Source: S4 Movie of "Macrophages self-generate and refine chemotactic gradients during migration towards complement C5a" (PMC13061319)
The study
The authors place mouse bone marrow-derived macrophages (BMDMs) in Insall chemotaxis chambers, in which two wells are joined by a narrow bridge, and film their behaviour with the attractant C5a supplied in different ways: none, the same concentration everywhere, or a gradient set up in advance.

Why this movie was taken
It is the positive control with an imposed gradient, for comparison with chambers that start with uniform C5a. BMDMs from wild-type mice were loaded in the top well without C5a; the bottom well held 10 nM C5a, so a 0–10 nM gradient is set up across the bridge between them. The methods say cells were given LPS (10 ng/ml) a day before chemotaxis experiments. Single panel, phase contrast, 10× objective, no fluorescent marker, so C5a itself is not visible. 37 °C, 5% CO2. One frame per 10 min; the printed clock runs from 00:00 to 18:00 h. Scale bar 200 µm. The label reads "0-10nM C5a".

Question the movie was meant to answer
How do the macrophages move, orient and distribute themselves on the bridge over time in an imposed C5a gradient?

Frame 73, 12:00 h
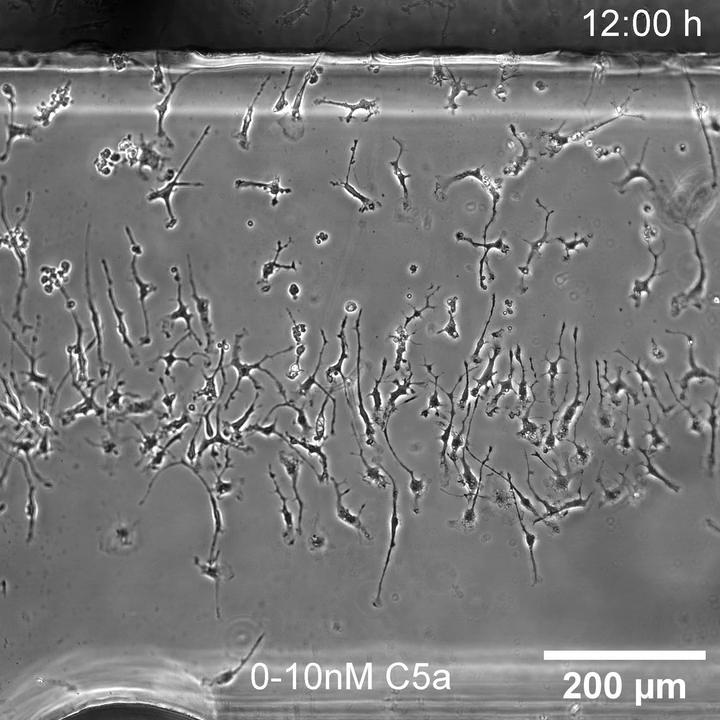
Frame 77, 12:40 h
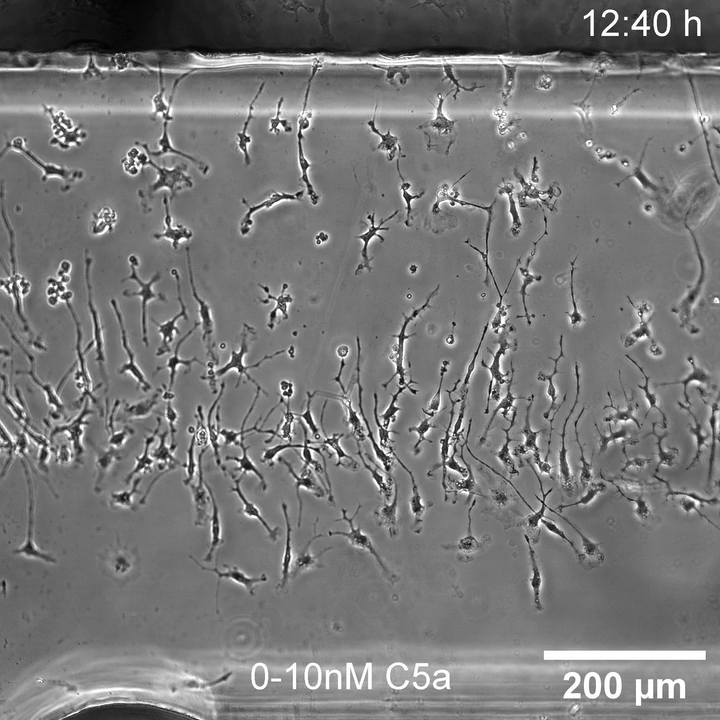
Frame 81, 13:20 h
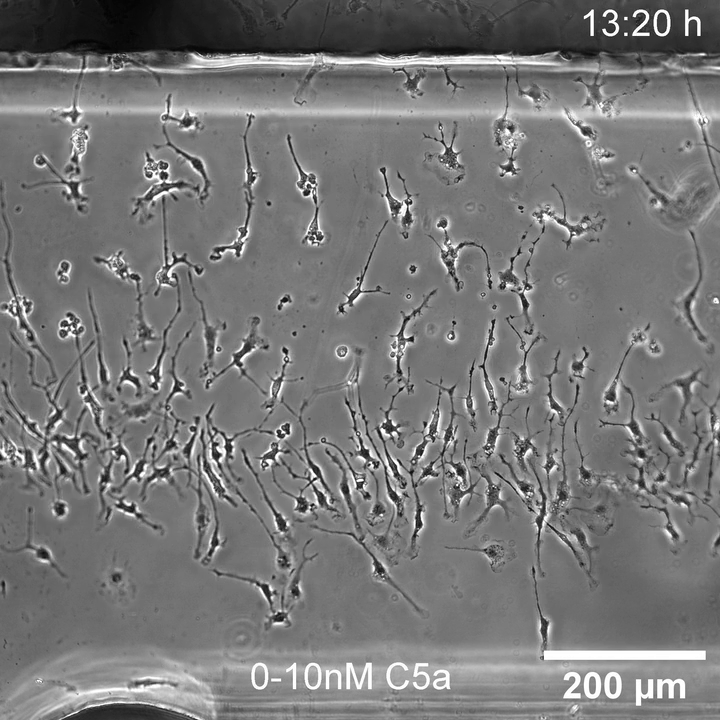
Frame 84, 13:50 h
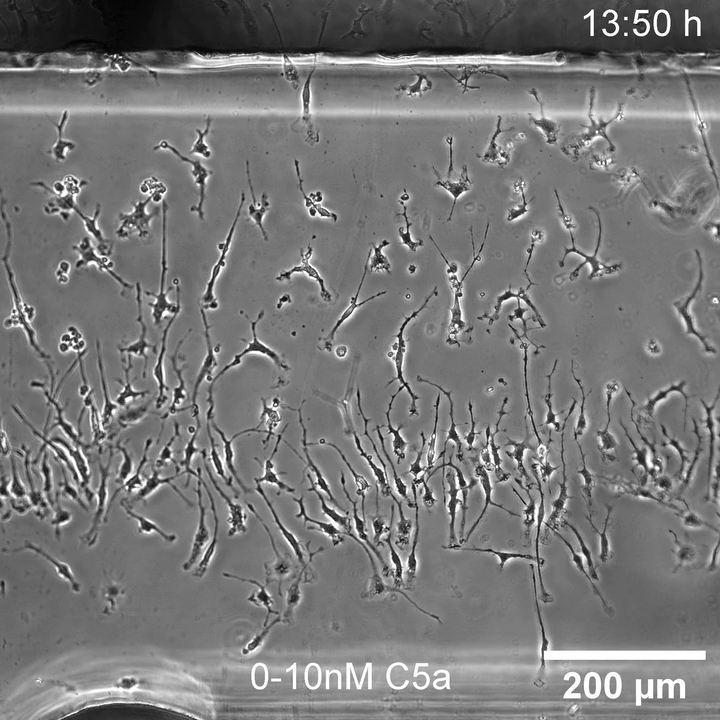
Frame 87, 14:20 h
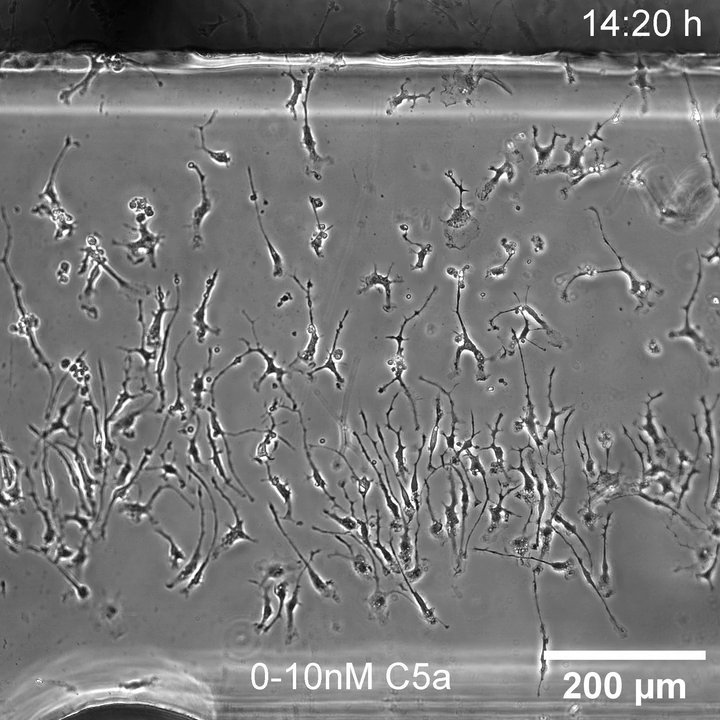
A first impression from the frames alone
A cluster of round bodies seems to be relayed from macrophage to macrophage, and the last contact interrupts a climbing cell. Seen: one rosette of round, bright bodies can be followed with fair confidence from about 12:00. It rides with successive macrophages and moves up-gradient by very roughly 150 µm in 6 h, well below single-cell speeds. At 16:40-16:50 it hangs from a macrophage by a thin neck. By 17:10 that cell has gone on and the rosette lies free and still. A follower pointing at the source at 17:20 is beside it at 17:40, and at 18:00 spreads crosswise next to it with a thin lamella. A small doublet nearby stays still and untouched from about 15:50. Known: macrophages tether and engulf dying cells. Inference: the rosette is apoptotic cells or unspread passengers, and contact with it can briefly override C5a orientation. Selective engagement (rosette but not doublet) would suggest surface eat-me or adhesion signals. The notes describe towing and shedding, but not the whole relay or the re-engagement by a later cell.

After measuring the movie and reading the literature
Macrophages tow and pass on round clumps
One clump of round bodies was followed as climbing macrophages towed it, split it and dropped it, but the claim that touching it interrupts a climber is not supported: the last cell to touch it kept climbing for about 20 minutes and turned sideways only in the final ten minutes, while still attached to the clump.

The test that would decide the claim, contacted climbers against matched uncontacted ones, could not be made: my rosette detector missed the very rosette at issue. What follows rests on one rosette, two approaching cells and one turn, read by hand at full frame rate.

Macrophages climbing this 0-10 nM C5a gradient drag clumps of round, bright bodies, present on the left flank from about 05:00. The reader's rosette is real and can be followed from frame 66 to 109. Between 12:00 and 16:50 it moves 149 µm up-gradient at 0.52 µm/min, then stops where it is dropped. That is below cell speed (about 1.1 µm/min) but equal to the mean up-gradient velocity of cells away from clusters, 0.50-0.54. It is towed by tethers, joined by other bodies, divided at frames 99-101 and released by 17:00. Holders cannot all be told apart, so the number of relays is unknown. Towing by adhesion is the simplest reading; what the bodies are is untested.

The claim that contact interrupts a climber is not supported. The follower touches the rosette at 17:30 and keeps climbing at 1.4-2.0 µm/min for 20 min. Its segmented axis is crosswise from 17:50 and its speed falls only in the last step, with a rear process still joined to the rosette. An earlier cell left the same rosette at about 2-2.5 µm/min. So 2 of 2 judged cells kept climbing at first contact. Against my reading: a stop with a crosswise axis is uncommon elsewhere (6 of 104 windows; 0 of 15); the rosette and its holders advanced slowly at frames 89-98; and in S8 a cell stays wrapped around debris. A delayed effect of attachment, mechanical or signalled, is therefore open.

The selectivity claim fails: the 'untouched' doublet lies in the wake of a macrophage that had overrun a brighter doublet at frames 89-93.

Sampled frames of four other movies show single passengers but no such relay (0 of 4). The paper does not discuss clumps in the text I read or searched; Fig 1B(iii) shows them. Figs 2-5 and the remaining supplements were not opened; by caption none shows this recording. The nearest paper opened is PMC6746390, tethered transfer of conidia between living phagocytes; several macrophages per corpse and priority of corpses over wounds are also published. What is left is one towed and divided clump in a C5a gradient: a minor, marker-free case of known behaviour.

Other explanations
1. Contact signals briefly override C5a orientation: about 15%. For: the turn happens while attached, it is uncommon elsewhere (6/104), and in S8 a macrophage stays wrapped around immobile bright debris in sampled frames 100-120. Against: no slowing for about 20 min after first contact; an earlier cell left the same rosette fast. 2. Ordinary pause unrelated to A: about 25%, overlapping with the held-rear reading. For: 32% of climber windows away from clusters end in a stop (20% of 15; 47% of 17). Against: the combined stop and crosswise turn is uncommon. 3. Attempted engulfment: compatible, about 30% as a contributor. For: a macrophage overruns the bright doublet at 89-93 and carries ringed bodies at 94; the follower picks up a small pair at 103-104, no longer distinct at 105. Against: A persists over 7 h largely uningested; no uptake marker. 4. Selective engagement (rosette but not doublet): about 5%; the bright doublet was overrun (1 of 1 followed back). 5. Rosettes confused with one another: unlikely for A at 10 min, although membership changes at 89-101. 6. Flow moving A: unlikely; free bodies stay put while A moves.

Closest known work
Nearest opened: PMC6746390, tethered 'shuttling' of fungal conidia from living neutrophils to macrophages, with drawn-out tethers. Same: cargo passed between live phagocytes through a tether. Differs: internalised fungal cargo, one-way, two cell types. PMC7612538 (opened; fly embryo): several macrophages are often needed to clear one fragmenting corpse, and corpse load does not change basal motility or wound migration. Differs: identified, internalised corpses. PMC10952863 (opened; review): macrophages can ignore wounds and prioritise apoptosis, citing Moreira 2010; uncleared corpses may interfere with wound recruitment. Differs: in vivo, no contact tether. Search results only: PMC4669715 and PMC3728300, tethering of apoptotic cells; PMC8060507, prioritising cues. Left as new: only that one uningested clump of unknown bodies was towed about 150 µm up a C5a gradient and split between macrophages; I found no print report of that in a limited search.

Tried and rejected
Automated rosette-contact test: the loose detector flags ordinary cells with bright halos; the strict one missed A at frames 86 and 105 on the check image. Its 21 'contact' events (up-gradient velocity 0.07 before, 0.56 after; matched sham after 0.33, interval -0.02 to 0.66) are not a valid test. Among events already climbing, contact fell 0.85 to 0.62 (9) and sham 1.00 to 0.67 (288): no difference visible, equally invalid. Climbers near loosely flagged clusters (125 windows): stop 25%, axis above 60 degrees 27%, against 20% and 13% in 15 far windows: axis difference in the reader's favour, but flagged objects are often not rosettes and windows overlap. The 104-window reference uses the imperfect detector too. Sub-pixel registration of A jumped once a cell touched it, so stillness after 105 is by eye. Full-rate search of other movies not done.

